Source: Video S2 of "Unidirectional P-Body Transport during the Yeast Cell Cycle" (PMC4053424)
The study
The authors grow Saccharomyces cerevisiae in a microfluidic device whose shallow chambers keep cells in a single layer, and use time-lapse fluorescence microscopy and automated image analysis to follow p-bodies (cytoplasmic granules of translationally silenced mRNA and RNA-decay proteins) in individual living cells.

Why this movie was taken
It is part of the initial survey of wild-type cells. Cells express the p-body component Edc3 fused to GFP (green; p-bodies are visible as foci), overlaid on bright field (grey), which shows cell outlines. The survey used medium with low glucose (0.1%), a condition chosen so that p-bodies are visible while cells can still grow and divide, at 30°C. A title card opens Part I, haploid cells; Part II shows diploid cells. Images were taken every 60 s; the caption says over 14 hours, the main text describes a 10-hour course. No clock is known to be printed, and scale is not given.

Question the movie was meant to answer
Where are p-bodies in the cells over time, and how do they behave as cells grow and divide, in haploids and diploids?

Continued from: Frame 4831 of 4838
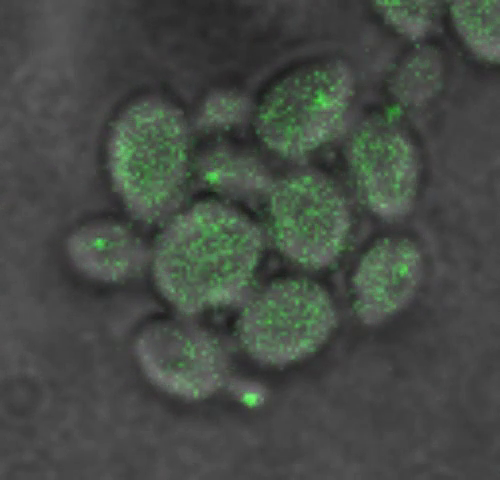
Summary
Budding yeast short of glucose condense Edc3, probably with silenced mRNA, into p-bodies while a soluble Edc3 pool remains. No clock is shown, but if the caption's 14 h spans the diploid part, about 4.3 movie frames are one minute and the haploid part lasts about 4 h. Haploids already held one dominant focus each at frame 91. From 136 to 1141, buds repeatedly gained a focus while their mothers lost theirs.

The first diploid began without a clear focus (1241) and shared diffuse Edc3 with her bud, where a focus first stood out (1441–1468). By 1711 both compartments had foci, so this division did not empty the mother. Between 1971 and 2031 her p-body waited at the opposite pole and then appeared in the bud emerging there. She kept no lasting focus to 2231 and rebuilt one by 2631. Daughters repeated the sequence through 4831, by when the cluster held about a dozen cells and buds.

The likely mechanism is capture on the new bud's actin cables and carriage by a type V myosin, neither labelled here. In the paper's companion movie, myo4Δ and she3Δ haploid mothers keep bright foci while their buds stay dark or gain only weaker spots, which supports the Myo4 route.

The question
The movie answers partly, and better for position than for mechanism. Between divisions, p-bodies wander through the cytoplasm, pausing at edges or poles. Around bud emergence they often lie near the bud site and are next seen in the bud, usually leaving the mother with grainy signal or weak patches. This appears in haploids (127–136, 244–298, 847–856, 865–892) and more clearly in diploids (2017–2026, 2305–2386, 2899–2908, 3916–3934, 4798–4825).

Transfer is not universal: one haploid bud stayed dark while its mother's focus went to her next bud, the first diploid pair both held foci (1711), and some buds stayed weak. One haploid focus was caught at a neck (847), but most crossings fall between images. Two small clusters cannot give a frequency, and one focal plane leaves dissolution with re-formation possible.

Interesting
1. The original diploid mother had no lasting p-body for roughly two hours (2026 to about 2539) despite grainy signal that is probably soluble Edc3, whereas one haploid mother refilled in about 15–20 minutes (856–919). Nucleation may be slow in some cells, giving the recipient a ready-made condensate. Confidence is moderate to low, because focus and brightness varied. Photobleaching or photoconverting the focus before budding, with z-stacks, would separate inheritance from new assembly and time the refilling.

2. A focus sometimes waited where a bud later emerged (before 2017 and 2305), but foci also left one edge to enter a bud on the opposite side (3871–3934, 4699–4825). Polarity machinery may capture p-bodies early without needing them there. Confidence is moderate. Imaging Edc3 with a Cdc42 or septin marker, and disrupting actin, Myo2 or Myo4, would test this.

3. Buds grew while dark or weakly supplied (the haploid bud born near 586, and 3592–3851), so a visible p-body is not needed for bud growth. Whether inheriting one changes the daughter is unknown. Comparing daughters with and without one for division time and starvation survival would test it.

